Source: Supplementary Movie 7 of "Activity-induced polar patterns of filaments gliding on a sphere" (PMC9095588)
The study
The authors enclose short actin filaments (typical length about 0.6 µm) and myosin motor fragments (heavy meromyosin) in giant lipid vesicles. The motors are anchored to the inner face of the membrane by biotin-streptavidin and, fuelled by ATP, propel filaments along it. PEG pushes filaments towards the membrane. The authors ask how a closed, curved surface affects the filaments' collective organisation. There are no cells; actin and myosin come from rabbit muscle.

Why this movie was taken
It follows one vesicle at 600 nM actin, the highest concentration shown in the main experiments. Only actin is labelled (Alexa Fluor 488 phalloidin); motors and membrane are not. The single panel is in false colour, apparently dark purple for low signal to yellow for high. It is probably a confocal z-projection, though the movie's description does not say so; a projection can overlay near and far sides. The printed clock, read as h:min:s, runs from 00:00:00 to 01:14:45 over 66 frames, about 69 s apart. Scale bar 5 µm.

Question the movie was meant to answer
How are the filaments arranged on the vesicle surface at this concentration, and does their arrangement or motion change over time?

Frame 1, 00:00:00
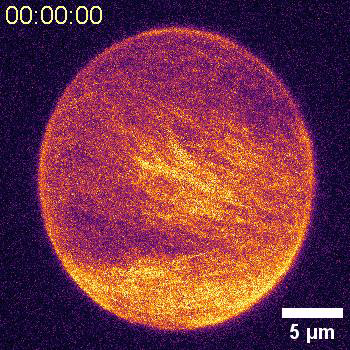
Short actin filaments here glide along the inside of a closed lipid shell. Heavy meromyosin, a two-headed myosin fragment without the tail needed to build thick filaments, is tethered to the membrane. Its heads use ATP to step toward a filament's barbed end, so the filament should slide with its pointed end leading. PEG crowds filaments against the membrane, making them meet often; in flat gliding assays, such encounters at high density can align neighbours into streams. A sphere adds a constraint: aligned filaments cannot cover it completely without defects somewhere, and gliding paths eventually return on themselves. The experiment asks what order emerges at 600 nM actin and whether it lasts.

Actin already lines the membrane, outlining a vesicle about 22 by 25 µm, but unevenly. Oblique streaks several micrometres long cross the middle. Because each filament is only about 0.6 µm, these streaks must contain many filaments, probably locally aligned. Another actin-rich zone fills one end of the vesicle, separated from the streaks by a sparser region, and the opposite end is also relatively poor in actin. The filaments have therefore organised partially, without one clean belt, although a projection could superimpose separate streams from the near and far sides. A single frame cannot show motion or filament polarity.

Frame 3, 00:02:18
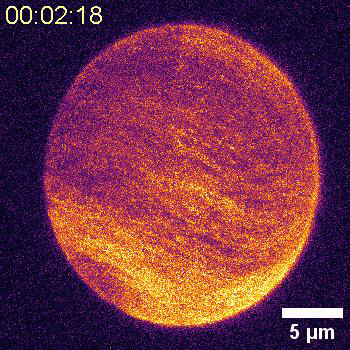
The actin layer is reorganising without becoming uniform: what looked like a dense cap at one end now reads as part of an oblique band. Its upper edge has advanced about 5 to 6 µm along one flank in 138 s, and a sparser patch has opened on the polar side of the band. Meanwhile the central streaks have thinned while keeping a similar slant, and actin has become richer along the opposite shoulder.

Filaments probably glide within these streams, steering one another through crowded encounters, so the dense zone shifts as its members move or turn. The edge's pace, about 40 nm/s, is close to the 40-50 nm/s that the authors report for a single stream in this system at 100 nM actin, so filaments gliding collectively could carry it. A match in speed does not prove it, because frames about 69 s apart let a stream travel roughly 3 µm between views, too far to follow single filaments. The unequal changes argue against simple in-plane turning of the whole vesicle, but rolling in depth remains possible.

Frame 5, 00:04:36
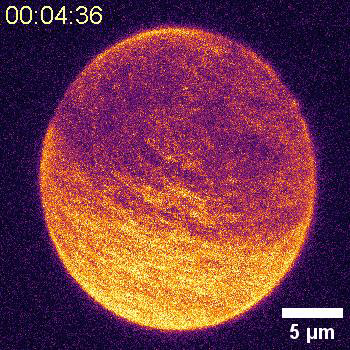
The actin-rich zone keeps climbing along the same flank: its front at the vesicle rim gains nearly 6 µm in 138 s, about 40 nm/s and much the same pace as before. Two intervals at a steady pace suggest sustained transport rather than random fluctuation, and that pace still sits near the authors' stream speed at lower actin concentration. The sparse polar patch shrinks against the rim and disappears, so dense actin now fills that whole end, while the opposite half and its shoulder become poorer. Filaments are probably being redistributed within a limited population, although rolling of a tilted band could also change its projection from band to cap; the earlier band reading is therefore provisional.

Fine streaks within the dense zone run roughly parallel to its oblique edge, suggesting that neighbouring filaments align along the band. Central streaks appear to shift toward the dense end while the flank front moves away from it. Opposing motions fit circulation around the vesicle, with near and far sides superimposed, but cannot separate filament gliding from whole-vesicle rolling.

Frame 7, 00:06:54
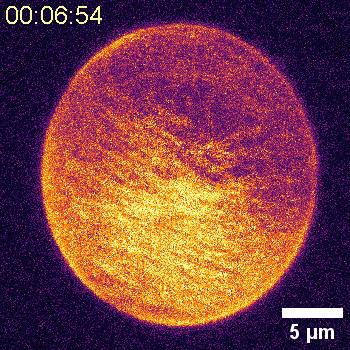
The dense actin population is moving off the vesicle's end and onto its face, so the cap was a passing arrangement. Through 00:05:45 actin still fills that end, while streaks join its margin to the sparse half. Over the next 69 s the margin at mid-vesicle advances roughly 3 µm, the densest actin now lies near the equator, and the pole thins again at the rim. The steady climb along the flank has not continued: the rim front gains only about 1 µm, then loses its sharp edge.

A sparser pole appeared at 00:02:18, closed by 00:04:36 and is now partly returning, which hints at a tilted band that circulates or wobbles, though one recurrence cannot establish a cycle. Most streaks keep the oblique slant, so filaments probably stay aligned while the stream shifts. A few faint streaks beside the sparse region slope the other way, perhaps from a turning stream or from the far side overlapping in projection. Vesicle rolling remains possible.

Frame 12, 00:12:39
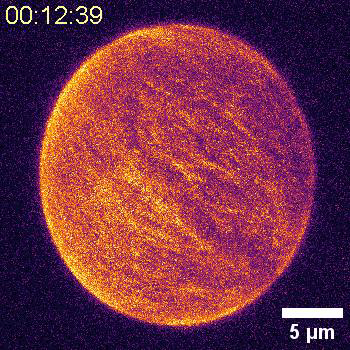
The dense actin mass is spreading out while its filaments keep a shared direction. By 00:08:03 the mass has reached the middle of the vesicle's face, with streaks running into the formerly sparse half. It then shifts toward one flank and loses its sharp margin, leaving a broad gradient and an actin-rich rim on that side by 00:12:39. Streaks now cross most of the face, and their slant has steepened from roughly 15-20° to nearer 40°; the few that sloped the other way are no longer evident.

Filament density and alignment are therefore partly separable: gliding filaments probably disperse along neighbouring streams while collisions keep them aligned. The steeper slant could mean the streams are turning, or the vesicle is rotating. Signal over the whole vesicle, rim included, rises about 20% as the mass comes onto the face at 00:08:03 and falls about 20% by 00:12:39. Bleaching cannot produce the rise, and a mere shift to the rim would not change the total much; more likely the view does not record both sides of the vesicle equally, so part of the mass has moved onto a side seen less well.

The sparse polar patch widened again at 00:08:03 and closed by 00:09:12, strengthening the hint of circulation, though it has not reopened since.

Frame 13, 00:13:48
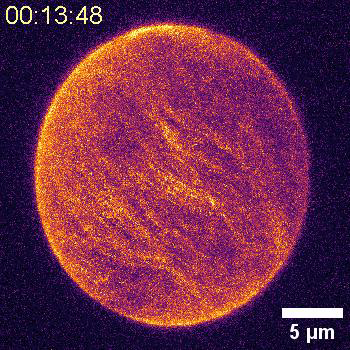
The dense actin zone gives way to separate streams as actin continues to leave the visible surface, while the filaments that remain stay locally aligned. In 69 s the broad actin-rich area beside the flank loses density, and sparse lanes about 1-2 µm wide open between oblique streaks, the longest spanning roughly 10 µm. The flank rim thins toward the lower end, while the opposite lower shoulder becomes slightly richer. Signal over the whole vesicle drops by a further tenth, so the layer is thinning in this view rather than simply being shared out more evenly. Bleaching could dim the whole layer but would not carve lanes while neighbouring streaks stay prominent; filaments passing round to the less visible side fit both changes.

Collisions probably gather gliding filaments into lanes and deplete the membrane between them, though streaks from the far side could also be rotating into view. The slant is no longer uniform: an upper streak runs at about 50-55°, a central one nearer 30°, so the streams may bend or splay as they follow the curved surface, or near and far layers may overlap. The continued turning toward steeper angles suggested earlier is therefore not general.

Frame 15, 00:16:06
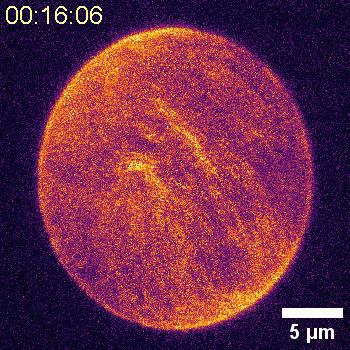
Two filament streams now meet at an angle, and one of them bends sharply beside the other. By 00:14:57 the separate streams have given way to two main ones, and the lower one curves, running almost level from the flank before turning obliquely down. By 00:16:06 its flankward arm has faded, leaving a sharp bend with dense actin at its crest and fainter actin fanning out below, while the upper stream has narrowed into a nearly straight strand about 8 µm long. This supports the earlier suggestion that streams bend.

The bend resembles a comet-shaped +1/2 defect, where filament orientation turns around a point, although overlapping near and far layers could mimic it. In this same system at 150 nM, the authors describe two streams of mismatched orientation merging through just such a transient defect, so a collision between streams is a likely cause here. If the crest is the same structure, it shifted about 3 µm in 69 s, or roughly 43 nm/s, close to the stream speed they report at 100 nM; it may be carried by gliding filaments. The lower flank has become poorer in actin and the opposite lower shoulder richer, so filaments are probably still being carried around the vesicle.

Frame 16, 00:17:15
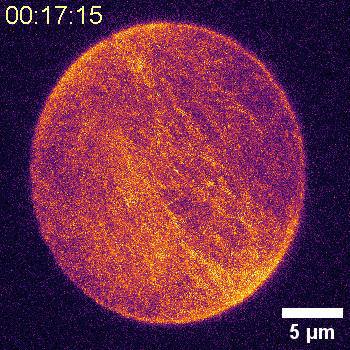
The filaments have realigned instead of bending further. In 69 s the sharp bend and its actin-rich crest disappear, and a nearly straight stream about 8 µm long now slants at roughly 50° down to the dense lower shoulder. It borders a broad actin-rich area on its flankward side. The upper strand has broken into several thinner, roughly parallel streaks separated by sparse lanes. The vesicle drifts less than 1 µm, too little to explain this rearrangement.

The two mismatched streams now share an axis, the outcome expected if they merged: filaments leaving the crest probably spread into neighbouring paths, where crowded encounters restored a common direction. Alignment can therefore recover even as individual streams dissolve. At 300 nM the authors describe the opposite outcome, a jam in which a local +1/2 defect does not resolve after streams collide; the quick loss of the bend here argues against such a jam. A defect could instead have moved out of view, and a brief overlap of near and far layers fits equally well. The shoulder has stayed rich in actin, perhaps because streams converge there, although a steeply viewed membrane also looks denser in projection.

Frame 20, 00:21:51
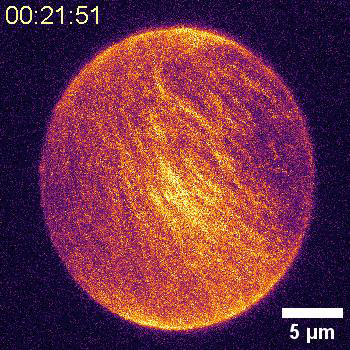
The dense actin population leaves the lower shoulder and gathers on the vesicle's face, while most filaments keep a shared oblique axis. It moves inward roughly 4 µm in the first 69 s, then about 3 and 2 µm, and almost stalls after 00:20:42 as a compact streaked patch. The shoulder rim thins behind it, so a passing mass fits better than the convergence point I suggested. Steady rolling would make projected motion fastest near the face's centre; the observed slowing argues against it as the sole cause, though uneven rolling remains possible.

The patch also brightens, so bleaching cannot dominate and the earlier dispersal was reversible. Gliding filaments probably turn into or jam within crowded streams, concentrating there; overlapping near and far streams could contribute. Streaks are steeper on the actin-rich flankward side than opposite, forming a fan. By 00:21:51 an upper strand has a sharp bend, showing that order remains locally unsettled, and actin is richer at both polar rims than along the sides.

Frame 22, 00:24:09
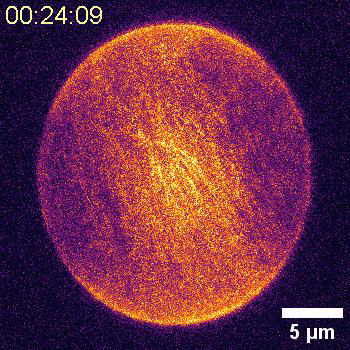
The actin is consolidating into a broad band across the face, joining the two actin-rich poles and leaving both flanks sparse. By 00:23:00 the compact patch has stretched into an oblique swath about 10 µm long, while the bent upper strand has broken down to a short thick piece. In the next 69 s the swath widens and steepens, and its densest part moves roughly 2 µm toward the upper pole, so the near-stall at 00:21:51 was only a pause. Rich poles and poor sides would fit a tilted belt around the vesicle, which the streams may be joining, but one projected view cannot prove that it closes.

Within the band, order is still unsettled: fine strands now arch, one turning from about 20° to 55° over some 7 µm, with steeper strands beneath. This recalls the bend at 00:16:06. Filaments may be turning around another defect, or crowded streams may be bending, though overlapping near and far layers could produce the same fan.

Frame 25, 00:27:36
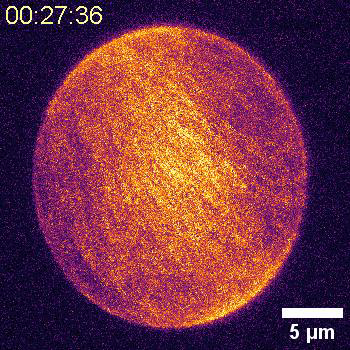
The filaments are straightening their arch and settling into a more coherent band, whose axis then swings. By 00:25:18 the fanned strands have become mostly parallel streaks, steepened to roughly 65-70°, and similar streaks appear in one sparse flank. The band then extends about 15 µm at 00:26:27, with one margin still bowed, before leaning to roughly 45-50° by 00:27:36. If the arch marked a defect, it has moved, annihilated or been obscured.

As the band leans, the actin-rich rim at each pole shifts toward the shoulder nearest the band's end, on opposite sides. This matched shift strengthens the case for a tilted belt whose whole axis reorients, perhaps because filaments steer collectively. In-plane vesicle turning could do the same, as the unlabelled membrane offers no landmark, but it would not explain the straightening or the partial refilling of one flank. Filaments are probably still exchanging between the band and its surroundings.

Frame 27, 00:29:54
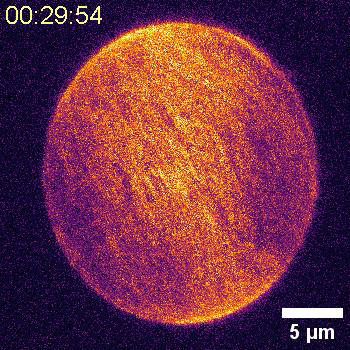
The band is swinging back from its lean and loosening into finer streams, so its axis behaves more like a wobble than a steady turn. Streaks steepen from about 45-50° to roughly 55-60°. The sparse patch beside the band moves from the upper shoulder toward mid-flank, as actin fills its former place by 00:28:45. The lower actin-rich rim also returns from the shoulder toward the pole, consistent with the same swing.

The upper rim, however, becomes richer toward both shoulders, and actin builds up on the face beneath it, while the compact central mass breaks into thin, nearly parallel streaks separated by sparse lanes. Whole-vesicle turning could contribute, but in-plane turning alone cannot explain this unequal redistribution. Filaments probably glide along the band toward the upper pole while collisions keep them aligned. Far-side streams entering the projection could also contribute, and net flow cannot be established without tracking filaments.

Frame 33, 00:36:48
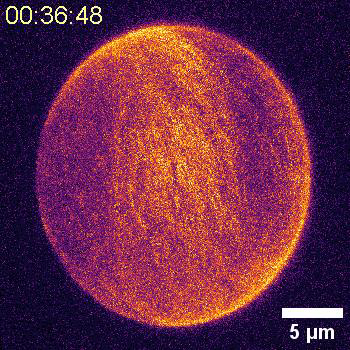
The filaments are gathering into a steeper, nearly pole-to-pole band, and its two flanks are being cleared. Through 00:32:12 the streams still slant at about 60°; by 00:33:21 the densest actin has packed against a sharply bounded sparse patch on one upper flank. The opposite flank then empties, leaving an abrupt, near-vertical margin by 00:34:30. Streaks there stand almost upright while those across the band remain oblique, and by 00:36:48 most of the band, about 10 µm wide, is steep.

The turning begins on one side, so filaments are probably realigning through local collisions; in-plane vesicle turning would rotate all streaks together. Rolling could still contribute. The rims remain richest at the upper shoulder and along the diagonally opposite lower flank, not directly at the ends of the steep face band, so a flat, rigid belt fits poorly; a bent or twisted one is likelier. The upper shoulder on the cleared side of the patch has lost actin, so the suggested flow toward the upper pole did not persist as a general build-up.

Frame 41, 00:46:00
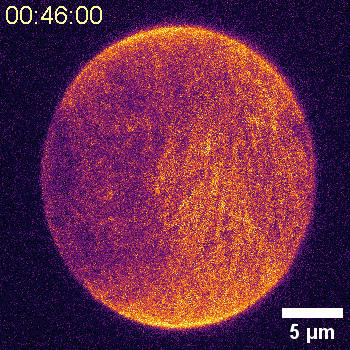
The aligned filaments are swinging past pole-to-pole and leaning the opposite way, while the actin-rich band shifts onto one flank. By 00:40:15 actin has refilled the sparse patch beside that flank; by 00:42:33 the compact band has dispersed and the lower part of the opposite half has emptied. Two streams then stand out at 00:44:51: a dense central one tilted about 70° the new way, and another curving along the flank with the old tilt, so the filaments fan out downward. By 00:46:00 these have blended into a broad mass, leaving nearly half the face sparse.

The rim maxima also turn in the same sense, from the upper shoulder to the upper pole and from the lower flank to the lower pole. This favours continued turning of a tilted belt over the simple wobble I proposed at 00:29:54. Vesicle rotation could contribute, but the dispersal, regathering and fanning suggest that filaments are still gliding and realigning locally. The recovery of dense streams also argues against bleaching as their cause of fading.

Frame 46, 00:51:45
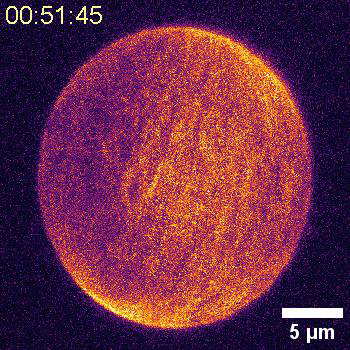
The filament belt keeps turning in the sense seen since 00:36:48, and the face band re-forms as it goes. By 00:47:09 the diffuse mass has sharpened into long, nearly pole-to-pole streams, with central streaks and flank streaks still tilting opposite ways. From 00:48:18 its margin advances, ending about 3 µm into the sparse half, and by 00:51:45 the clearest central streaks slant at about 60-65°. The upper rim maximum moves onto its shoulder first. The lower one stays near the pole until about 00:49:27, then shifts the opposite way, leaving the two roughly opposed along a new diagonal.

This lag argues against the vesicle simply turning rigidly in plane. It fits a flexible belt whose filaments glide and realign locally, though rolling could contribute. A few short, nearly level streaks in the sparse half at 00:47:09 cross the band's axis; they may be filaments too dilute to be aligned by neighbours, or far-side filaments showing through. They do not persist, while the main streams remain ordered.

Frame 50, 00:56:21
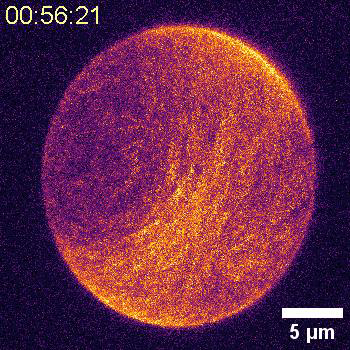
The filaments are now curving around the sparse region instead of turning as one straight band. First the swing pauses: by 00:54:03 most streaks have steepened from about 60-65° to nearly upright, against a near-vertical margin. Then actin spreads inward from the lower flank, its edge moving roughly 3 µm onto the face by 00:56:21. The sparse half becomes a rounded patch, and streams bend from steep above to about 30-40° below it, with the densest actin gathering at the bend. The upper rim maximum barely leaves its shoulder, so rigid in-plane turning again fits poorly.

Filaments probably follow the band's bend collectively, with crowded neighbours keeping them locally aligned as the path curves. The sparse patch may be one of the two actin-poor caps expected beside a closed belt, where aligned filaments would have to turn most tightly. Rolling or far-side overlap could also bring this curved edge into view, and the direction of gliding along it remains unknown.

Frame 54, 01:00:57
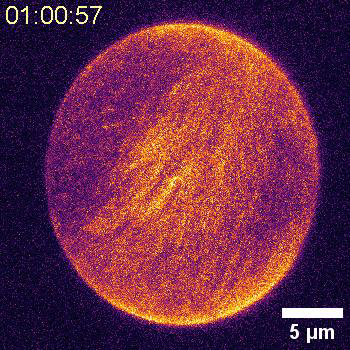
The filaments are relaxing the bend and carrying the dense band back across the face, while part of the opposite flank empties. By 00:57:30 the curved stream has become an oblique wedge. Its margin then pushes about 3-5 µm into the rounded sparse patch. A second sparse patch opens on the opposite lower flank by 00:58:39 and persists. The band now has an actin-poor area on each side, which strengthens the idea of two caps beside a belt.

Order stays local: two compact parallel streams appear at 00:58:39, blur into a downward fan by 00:59:48, then separate again, with central streaks near 45-50° and steeper ones toward the emptied flank.

The lower rim maximum crosses the lower pole to the other shoulder, and the upper one shifts back toward its pole. These shifts reverse the earlier swing while the upper face streaks lean further the other way, so neither rigid in-plane turning nor steady one-way belt rotation fits. A twisting belt with gliding, realigning filaments probably does, though rolling could contribute.

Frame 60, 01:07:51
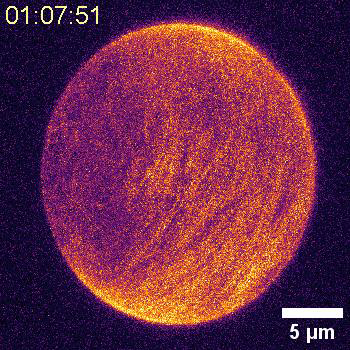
The filaments straighten their oblique streams and then bend them around a sparse region again, much as at 00:56:21. By 01:02:06 the two compact streams have dissolved into a broader band, and by 01:03:15 its central streaks stand nearly upright, though at 01:04:24 those on the two sides already slope differently. Actin is spread more evenly at 01:05:33. Over the next 138 s one half of the face empties again and dense streams curve around it, from near-upright above to about 50-60° below, while actin spreads from the lower flank onto the face.

The lower rim maximum recrosses the lower pole, undoing its last shift, but the upper one moves only slightly onto its shoulder and back again. One end of the belt has therefore reversed without the other, which a rigid belt could not do. This suggests a belt that bends and swings back and forth, probably as gliding filaments repeatedly realign with neighbours; two similar episodes cannot establish a period, and rolling could contribute. The second sparse patch narrows and largely refills, so it was less persistent than I suggested, weakening the case for two stable caps.

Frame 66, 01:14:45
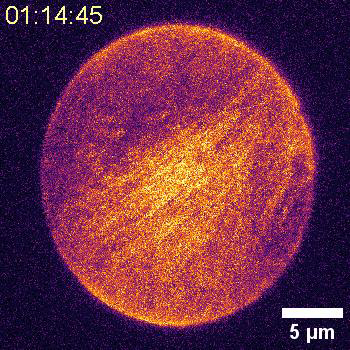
The filaments end the movie by carrying their dense band from the lower shoulder onto the face and leaning it further over. Through 01:11:18 the streams still curve around the sparse half. By 01:12:27 they have packed into a dense mass behind a sharp oblique margin, which advances slowly, then moves roughly 2-3 µm into the sparse half in the last 69 s. Central streaks flatten from about 60° to 35-40°, while those near the opposite flank stay steep, so neighbours probably turn together without the whole layer turning rigidly. The lower rim thins and a sparse patch reopens on the lower flank, again leaving actin-poor areas on both sides of the band.

The margin lies nearly parallel to the streaks, so its advance is sideways. Filaments gliding only along a straight band would not widen it this way; they must be turning, arriving along curved paths, or being carried by the vesicle's rolling. This lean exceeds the previous one, so the back-and-forth swing has no fixed amplitude. Fine streaks crossing the sparse area at 01:12:27 soon fade, perhaps dilute filaments or far-side overlap. After 75 min the actin still regathers, probably because the motors remain active: local alignment lasts, but the belt keeps bending and shifting.

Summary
Membrane-tethered HMM uses ATP to propel short actin filaments inside a closed vesicle, while PEG holds them against the membrane. Crowded encounters probably align neighbours into streams. At 00:00:00 actin already forms oblique streams and a dense region at one end, whose edge climbs one flank at about 40 nm/s. The dense mass moves onto the face by 00:06:54 and gives way to separate streams by 00:13:48. Two streams meet in a sharp bend at 00:16:06, which straightens within 69 s. Actin regathers by 00:24:09 into a broad band joining two rich poles between sparse flanks. Its streams stand nearly pole-to-pole by 00:36:48, then lean the other way (00:46:00-00:51:45). They bend around a sparse region at 00:56:21 and 01:07:51, with a partial reversal between, and end leaning at 35-40°. Local alignment outlasts every large arrangement. Total signal falls and recovers repeatedly and ends within about a tenth of its starting value, so bleaching is not the main cause of fading, and the motors probably stay active for 75 min.

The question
The filaments are uneven but locally aligned, most often in a broad oblique band with sparser areas beside it. The band at 00:24:09, 00:51:45 and 01:14:45, with rich rims near its ends, fits the authors' description of this vesicle: a polar band circulating around it, formed when a stream grows as long as the circumference. The single projected view supports a belt but does not by itself show that it closes, or that its filaments share one polarity. The arrangement clearly changes: streams separate at 00:13:48, gather by 00:24:09, and the streak axis swings through upright by roughly 110° in all. Motor-driven gliding is the probable cause: the early edge and the bend move at about 40 nm/s, close to the 40-50 nm/s that the authors give for a stream at 100 nM. Frames 69 s apart cannot resolve individual filaments or establish flow direction, and vesicle rolling may contribute. In the authors' jammed vesicle, also at 600 nM, the pattern changes more slowly and curved defects stay in view for tens of minutes, so the continual rearrangement here is not inevitable at this concentration.

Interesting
First, the vesicle keeps the same slightly elongated outline, about 22 by 25 µm, while the streams reorient. The band therefore probably does not set this shape, and turning an elongated vesicle in plane would not explain the swing. Confidence is moderate, because the vesicle could roll about its long axis or a fluid membrane could circulate within a fixed outline. Membrane-bound beads and a no-ATP control would test this.

Second, filament density collapses and recovers while alignment persists (00:12:39-00:24:09). Whole-vesicle signal falls and rises with it, so much of this may be dense actin passing to a side seen less well, as expected of a circulating band, rather than true density fluctuations of the kind known in other active matter. Confidence is moderate. Fast three-dimensional imaging of both sides could separate the two, at several ATP levels.

Third, sharp bends appear and straighten (00:16:06-00:17:15, 00:24:09-00:25:18). The first resembles the transient +1/2 defect that the authors describe when two mismatched streams merge at 150 nM, in contrast to jams where it does not resolve. Confidence is moderate for the first bend and low for the second. Separating the near and far surfaces by light-sheet imaging would show whether orientation winds around a point and whether the defect charges on the sphere sum to +2, as order on a sphere requires. Sparse second-colour filaments would reveal gliding direction.

